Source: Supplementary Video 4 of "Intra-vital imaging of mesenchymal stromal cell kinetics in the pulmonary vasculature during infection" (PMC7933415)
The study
The authors inject mesenchymal stromal cells (MSCs) into the bloodstream of anaesthetised, ventilated C57BL/6 mice, either healthy or with E. coli pneumonia, and film the lung surface through a window in the chest wall to study how the cells behave in the small lung vessels.

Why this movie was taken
It is one of two recordings (Videos 3 and 4) of the first pass of MSCs through the lung after a jugular vein bolus (5 x 10^5 cells in 300 µl). The MSCs carry the green dye CFSE and are the labelled objects; the image is single-channel greyscale widefield fluorescence, one panel, recorded at 25 frames per second. By order it is probably the E. coli-infected lung and Video 3 the healthy one, but the caption does not say. The animal is ventilated at 100 breaths per minute, so the tissue may move or blur. No clock or scale bar is visible in the supplied frames; the playback speed is not stated.

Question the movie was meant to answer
How do the labelled cells behave in the small vessels of the lung during their first pass?

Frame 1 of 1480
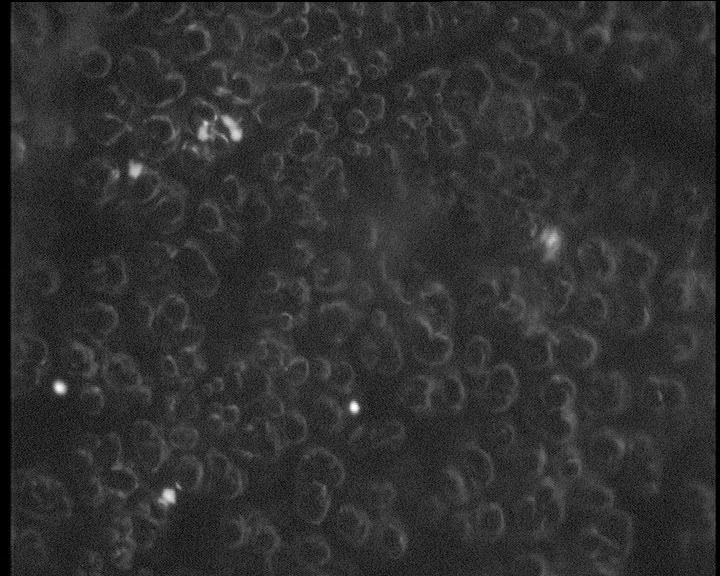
The lung is being viewed through its pleural surface, where air-filled alveoli lie packed against one another, and their thin walls carry the capillary mesh in which blood takes up oxygen. The alveoli appear as faint rings and arcs, probably through tissue autofluorescence or light bent at the air-liquid boundary, since only the MSCs carry CFSE. Blood from the right heart normally enters this mesh through arterioles and leaves by venules. Mouse lung capillaries are only about 5 µm wide, whereas suspended MSCs are near 20 µm and are expected to stop mostly in precapillary vessels (PMC11606219), so a jugular bolus meets its first narrow filter here. The experiment asks whether each cell squeezes through, pauses or lodges.

A few MSCs have already reached the field: two compact, rounded bright bodies have the look of single cells near the surface. The more ragged bright patches between alveoli could be deformed or clustered MSCs, or deeper cells whose light is scattered by the air spaces. Video 3 shows these same alveoli. The place of the right-hand patch was empty at its start, and most of the other bodies were in or near their present places by its later part. The bright bodies are therefore cells delivered earlier, not fixed autofluorescence. It also means Video 3 is the same lung earlier, so the two films are not a healthy and infected pair; nothing here shows whether this lung is infected. A single frame cannot separate cells in transit from arrested ones.

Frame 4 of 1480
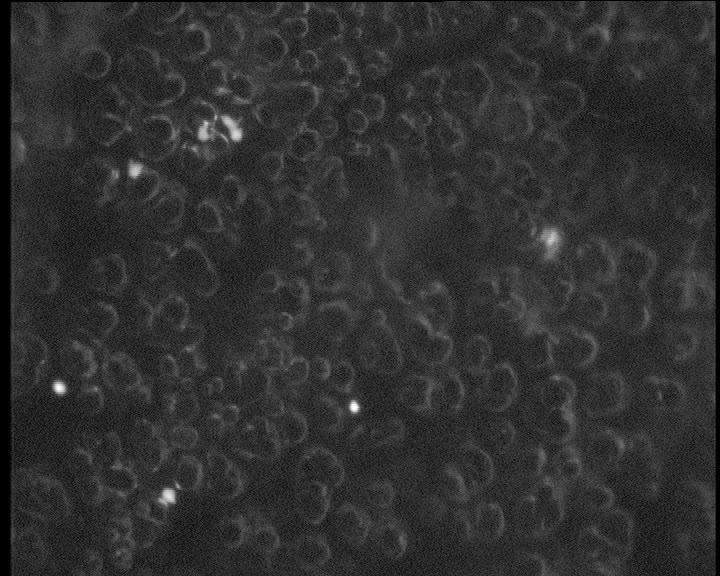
The MSCs are holding their places: both compact ones and the ragged patches sit against the same alveoli, with no visible change in shape, and no new cell has entered. Three frames span about 0.12 s if the recording plays in real time. Red cells in lung microvessels typically travel at hundreds of micrometres per second or more, so a cell carried freely by the blood should have shifted visibly. These cells are therefore probably stopped or moving very slowly, as expected of cells too wide for the capillaries. The interval is still too short to tell a brief pause from lasting arrest.

The alveolar outlines also stay nearly in register, with only faint changes in their rims. At 100 breaths per minute this covers about a fifth of a breath, and it falls in a quiet part in which ventilation barely displaces the tissue.

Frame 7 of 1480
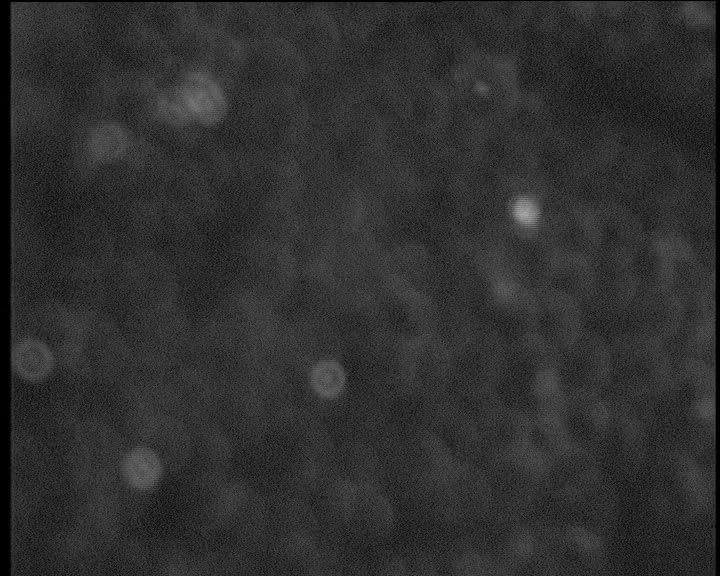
The ventilator is now moving the lung, and the labelled cells ride with it. The MSCs have all shifted together, in the same direction and by nearly the same distance, while keeping their spacing. A cell carried by blood would follow its own vessel, so this shared shift fits cells lodged in the tissue. The stroke is fast, developing within about 0.12 s if playback is real time.

The lung surface has also moved in depth, probably as the alveoli inflate or empty. The alveolar walls fade and the compact cells broaden into pale discs through defocus, not swelling. The hazy patch on the right instead sharpens into one rounded body, supporting a cell at a different depth. A faint spot farther up may likewise be newly focused, or a new arrival.

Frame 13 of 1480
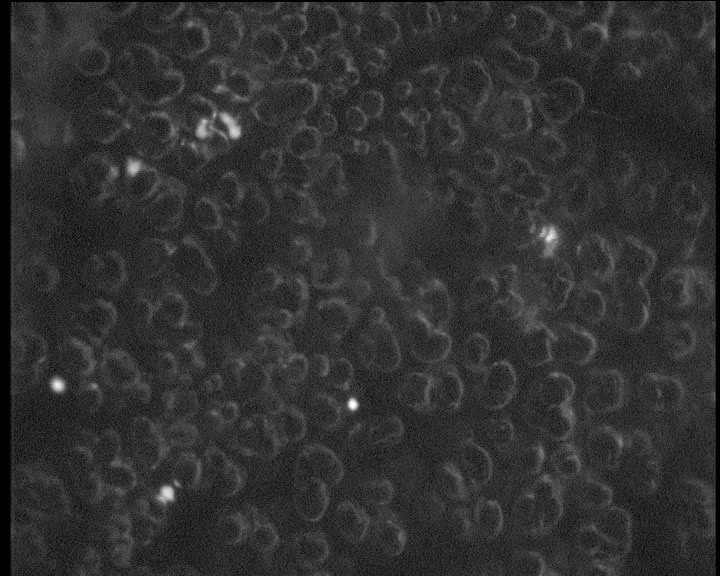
The lung has finished this breathing movement and come to rest, and the MSCs have gone with it. Most of the shared shift and refocusing came early, and the tissue was nearly still by the end of these 0.24 s (about 40% of a breath, if real time). All six bright sites moved together and kept their spacing, and the sharp alveolar walls are back. The cells have now stayed put for about 0.5 s, so one ventilator stroke and return did not dislodge them. This strengthens the case for lodging.

The body on the right, rounded a moment ago, looks fragmented again. It is therefore probably one deeper cell whose light is broken up by the air spaces above it, rather than a cluster. The pair at upper left stays split through the refocusing. In Video 3, the earlier film of this same lung, it was two compact, separate bodies about half an alveolus from here, so it is probably two cells that have advanced a little and deformed. The faint spot I flagged as a possible arrival has vanished among the alveoli, so it was probably a focus effect.

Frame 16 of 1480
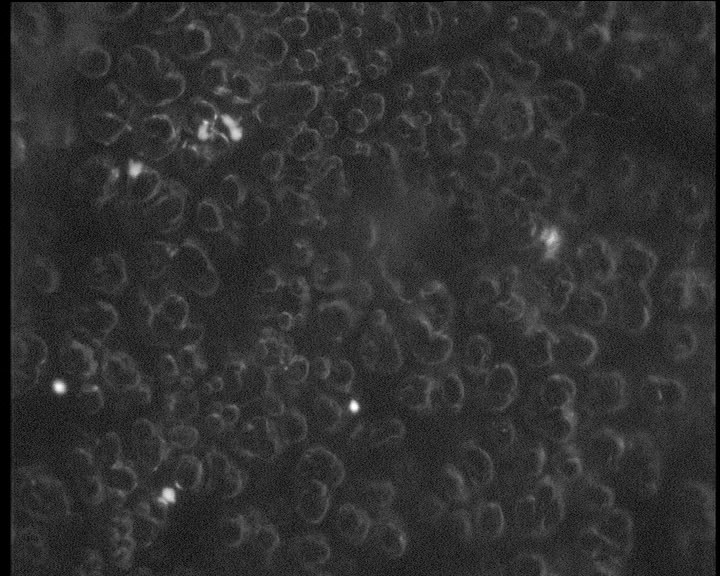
The lung is in the quiet part of the breath, drifting only slightly, and the MSCs drift with it. All six bright sites move by the same small amount in the same direction and keep their places beside the same alveoli; no new cell has entered. About 0.6 s has now passed if playback is real time, one full ventilator period, so the cells have stayed put through a whole breath, as expected of lodged cells. Lodging need not be absolute: compared with Video 3, the earlier film of this lung, the upper-left pair and its dim neighbour now sit about half to one alveolus away, while the central, right-hand and lower-left cells have not moved. Either these cells crept along their vessels between the films or others took their place.

The alveolar walls sharpen slightly around the pair at upper left while several on the right soften, so the pleural surface is probably tilting a little as the lung settles. Fine bright strands lie between the two bodies of the pair along an alveolar rim. They could be a thin stretch of one cell bent around the alveolus, or light from the cells caught at its air-liquid boundary.

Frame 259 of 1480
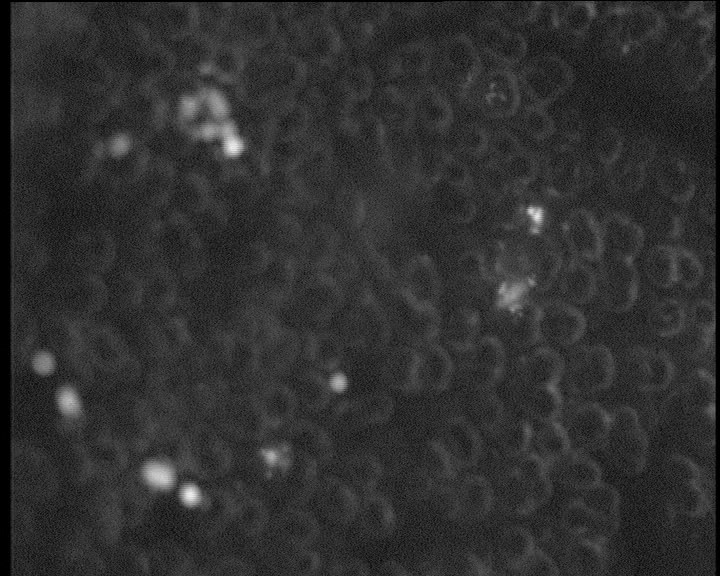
The bolus is now delivering MSCs into this part of the lung, and their arrest is visible as it happens. At least eight have lodged in roughly 10 s (some 16 breaths, if playback is real time), while all six original sites persist. Three ran to the upper-left group along one path, from the side nearer the centre of the field. The first appeared as a curved streak at frame 73, was shorter and slower by frame 76, and had docked against the pair by frame 85. The second smeared over about two alveolar widths in a single frame at 100 and sat behind the first by 103; the third followed at 169-172. Cells entering one feeding vessel and stopping behind one another would look like this. By frame 202 part of the row had shifted sideways, so docked cells can still be rearranged.

The others appeared between neighbouring sampled frames or breaths and then held: one just below the right-hand body (73), two beside or on the lower-left cell (by 133 and 214), one by the far-left cell (169) and a mottled, probably deeper one between the lower-left and central cells (220). Not every MSC stops in view: faint bodies crossed a dark band beyond the right-hand cell at frames 178-181 and 220 and were gone by the next views. The band is probably a larger vessel, so these passages need not be capillary transits.

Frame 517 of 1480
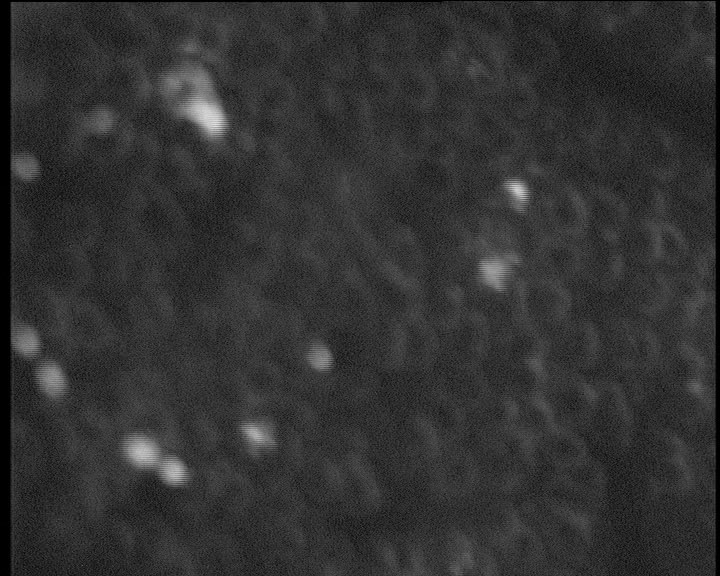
MSCs keep arriving early in this interval and then almost stop coming, and the lung holds on to nearly everything it has caught. Four more have lodged. One ran into the upper-left group at frames 283-286, and another is visible one step short of it at frame 316 and docked by 319, both on the path used by earlier arrivals. One came in near the far-left margin, below the isolated dim cell, blurred by motion at frame 289 and at rest by 292. One joined the upper of the two far-left cells at about frames 406-409. No further clear docking follows for about 4 s, apart from a brightening of the mottled body near frame 460 that might be another cell.

A few MSCs went by without stopping in view. One streaked along the dark band beyond the right-hand cells at frame 304, was about two alveolar widths farther on by 307, and then was gone; another appeared near the lower right only at frames 295-296.

Every site seen 10 s ago still has its bright cell beside the same neighbours, after about 17 more breaths if playback is real time. Ventilator stretch and the blood pressure behind the cells have evidently not pushed them through. Size probably matters most: in mice, weakening MSC adhesion did not significantly reduce lung trapping (PMC11606219). The present broadening of the cells is breathing defocus, not swelling.

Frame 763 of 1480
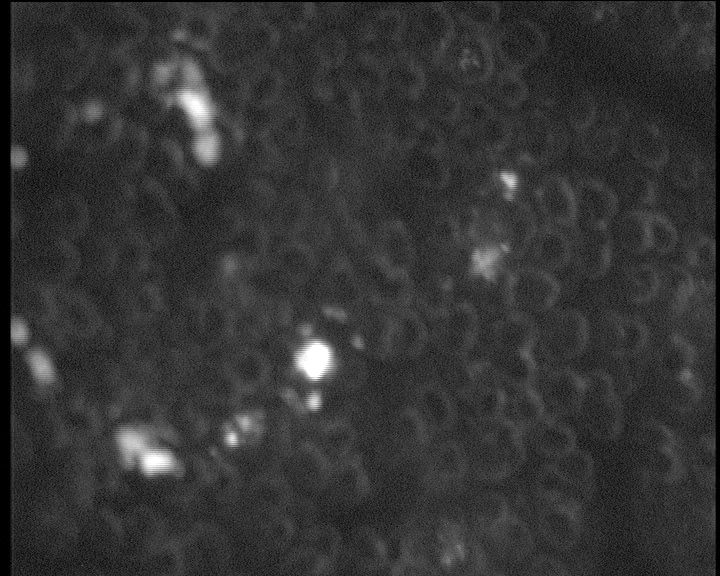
A second wave of MSCs arrives after the lull, at least seven of them, and most lodge where others already sit. At frame 544 one joined the upper-left group and another stopped below the dim central cell. Within about half a second the upper-left newcomer had closed its gap with the row, as if the queue advanced, and at frames 562-568 the next cell ran in along the same path and stretched out as it docked. One joined the lower far-left cell at about 562, and at least one joined the lower-left pair at 601-604. In the upper-left group these arrivals built a lengthening chain, and the repeated use of one route makes a shared feeding vessel likely, with obstruction helping each next cell to stop.

At the central site a heavily labelled MSC appeared beside the dim cell between frames 643 and 646, with both bodies distinguishable at first. A second abrupt brightening at 682-691, in a body still brightest through the breath, is probably another cell packed onto them. The small flecks around it are probably its light caught at neighbouring alveolar rims, but the body just below is a separate cell, the one that had stopped there 4 s earlier. A faint spot farther up appeared near frame 619 and could be a deep arrival. The mottled body split into two spots near frames 739-754, either a rearrangement or another cell.

No earlier site has lost its cell after about 16 more breaths (10 s, if playback is real time), so lodging is lasting.

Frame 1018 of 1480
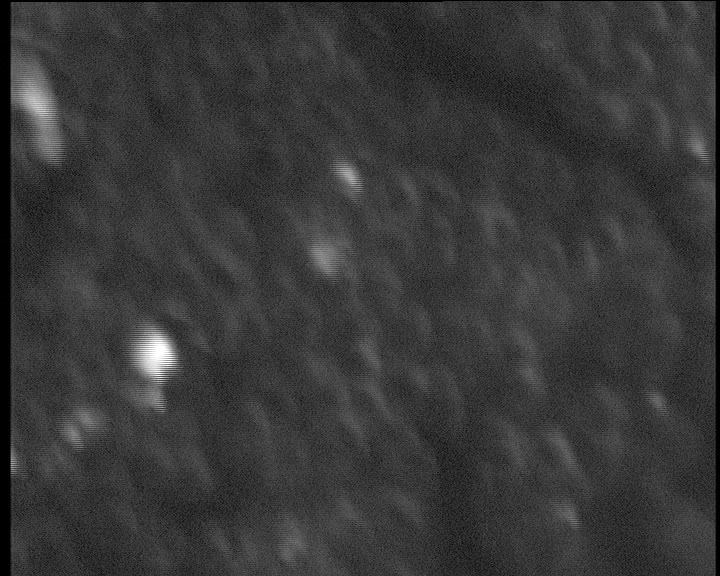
Delivery has paused, and the lung still holds the MSCs it trapped. About 10 s (17 breaths, if playback is real time) have passed, and the upper-left chain, the lower-left cells, the central bright body and the right-hand pair keep their arrangement. While this tissue stayed in view none of the sites followed showed an abrupt gain or loss, so the second wave was followed by a quiet spell and no release. Late in the interval the whole lung surface slid sideways in the view, with almost unchanged spacing between cells. The far-left cells were therefore carried out of view rather than released, and the bright spots near the right margin may be cells that lodged earlier in tissue only now exposed. The current streaking and broadening reflect rapid movement.

In the sharp, quiet part of the breath, the central body resolved into two bright lobes with a dimmer part beside them. This fits the original dim cell with the two brighter arrivals wedged against it, though alveolar air surfaces could split one cell's light. Its lower neighbour still forms its own disc in defocus. Such close packing fits cells obstructing a shared vessel.

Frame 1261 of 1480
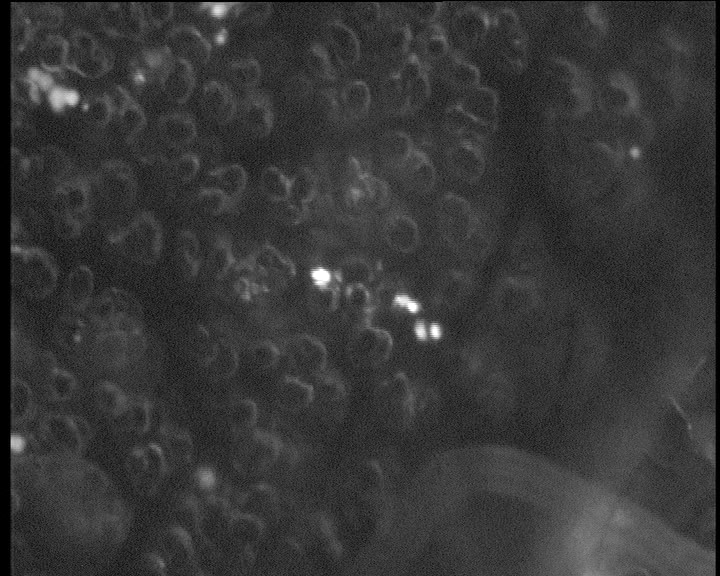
MSCs are lodged across a wider part of the lung than the earlier view covered. The alveoli and cell arrangement no longer match those at frame 1018, and a broad curved structure, perhaps a lobe edge or tissue beside the window, has come into view. The view has moved across tissue with further single cells, a short row of three and several crowded clusters, so the missing earlier cells cannot be counted as released, nor these as arriving now.

The bright bodies here ride one complete breath together and return beside the same alveoli, so they too are held. Three compact ones lie close together near the center, and a cluster sits at the upper left. Video 3, the earlier film of this lung, appears to show the same tissue, recognisable by the curved edge and an isolated spot, with a single cell where this group now lies. The group therefore probably built up around an early cell, which again fits a shared feeding vessel or obstruction. The lowest central body splits into two spots only in sharp focus, so it could be two cells or one whose light an alveolar rim divides.

The central bodies span roughly a third to two thirds of an alveolar outline. Mouse alveoli are typically 40-60 µm, so these are probably about 15-30 µm across, the upper end inflated by glare, and far wider than a capillary.

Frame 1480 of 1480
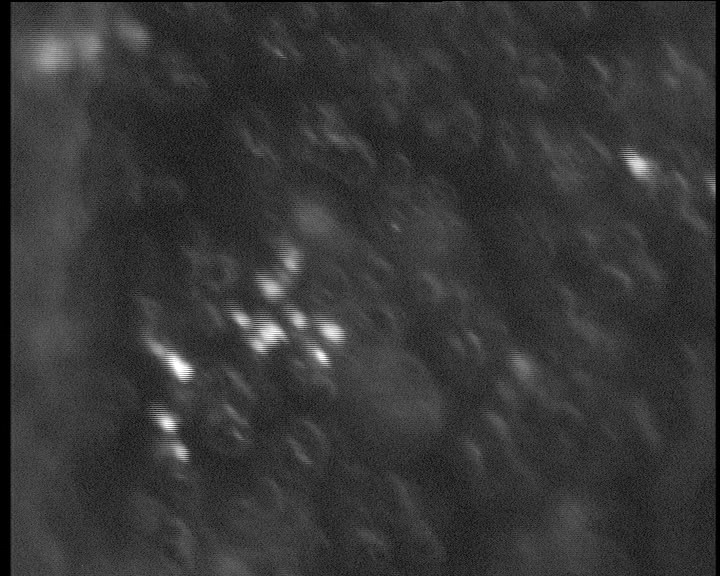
The lung traps MSCs very unevenly: the view has moved again, to tissue where about a dozen bright bodies crowd a few alveoli while most of the field holds few. Video 3, the earlier film of this same lung, shows these alveoli with one bright cell at the site of the crowd, so most of these MSCs have been delivered and held since then. Their arrivals were not seen, so they are not evidence of a burst now. Several line up in short chains, as expected of cells stopping one behind another in a small artery and its branches; the vessels themselves are unlabelled, so this is inference.

The group went through a complete breath and returned beside the same alveoli, and it is now streaked only because the next stroke has begun. At mid-stroke most bodies defocused into separate overlapping discs, which supports many individual cells, though alveolar surfaces could split some. The linked upper pair may include a stretched cell.

Over roughly a minute, if real time, MSCs that stopped in this movie stayed, while a few passed through the view without stopping. Any effect of infection is untested, since Video 3 is the same lung and not a separate control.

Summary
The lung acts as a sieve for MSCs. Blood from the right heart must cross capillaries about 5 µm wide, whereas suspended MSCs are near 20 µm (PMC11606219). A breath recurs every 15 frames, which matches 100 breaths per minute at 25 frames per second, so playback is probably real time.

Six bright sites were in place at 0 s and stayed beside the same alveoli through the first breaths. At least eight more MSCs lodged by 10 s (frame 259), four by 16 s (frame 409) and, after a lull, at least seven between 22 and 30 s (frames 544-754). Site brightness rose in abrupt steps and never fell abruptly, and no site lost its cell before the view moved near 40 s (about frame 1000). In the upper-left group cells ran in repeatedly along one path and stopped one behind another. A few others crossed the field without stopping. Breathing shifted and defocused the cells without freeing them. Later views, to 59 s, showed other tissue with unevenly grouped, lodged cells.

Video 3 shows the same alveoli earlier, with hardly any cells at its start. The two films are therefore one lung in sequence, not a healthy and an infected animal.

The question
MSCs that become visible mostly stop in the small vessels and stay. Frames 73-85, 100-103, 289-292 and 316-319 show cells slowing or docking, and every one that docked was kept for the 15-35 s it could be followed. Arrest comes within a fraction of a second of entry. It is not wholly rigid: the upper-left row rearranged and closed up (frames 190-205, 547-556), and three bodies sit half to one alveolus from their places in Video 3. Some MSCs do not stop in view: faint bodies ran along a dark band, probably a larger vessel, at frames 178-181, 220 and 304-307, and one appeared elsewhere only at 295-296.

Unlabelled vessels leave the site of arrest, arteriole or capillary, unknown. Only every third frame could be examined here and deep or out-of-focus cells are faint, so the trapped fraction cannot be given. Holding beyond about a minute and any effect of infection are not tested here.

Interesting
1. MSCs accumulate beside earlier MSCs. At the upper-left group at least five cells took the same route (frames 73, 100, 169, 316 and 562-568), which makes a shared feeding vessel likely. Whether a lodged cell also obstructs the next is uncertain. Labelling plasma and endothelium, and comparing with inert beads of matched size, would test this.

2. Arrivals came in two waves, at about 3-16 s and 22-30 s, with few or none between or after. The gap is clear at the sites followed, the cause unknown: uneven injection, recirculation or diversion of flow around blocked vessels. Recording the injection time and pressure together with a plasma tracer would separate these.

3. The central site brightened in two abrupt steps (frames 643-646 and 682-691), from one dim cell to a body with two bright lobes and a dim part. Two heavily labelled arrivals packed against the first is the likeliest reading; the first step is secure, the second moderately so. Mixing MSCs carrying two dyes and imaging with gated two-photon microscopy would test it.

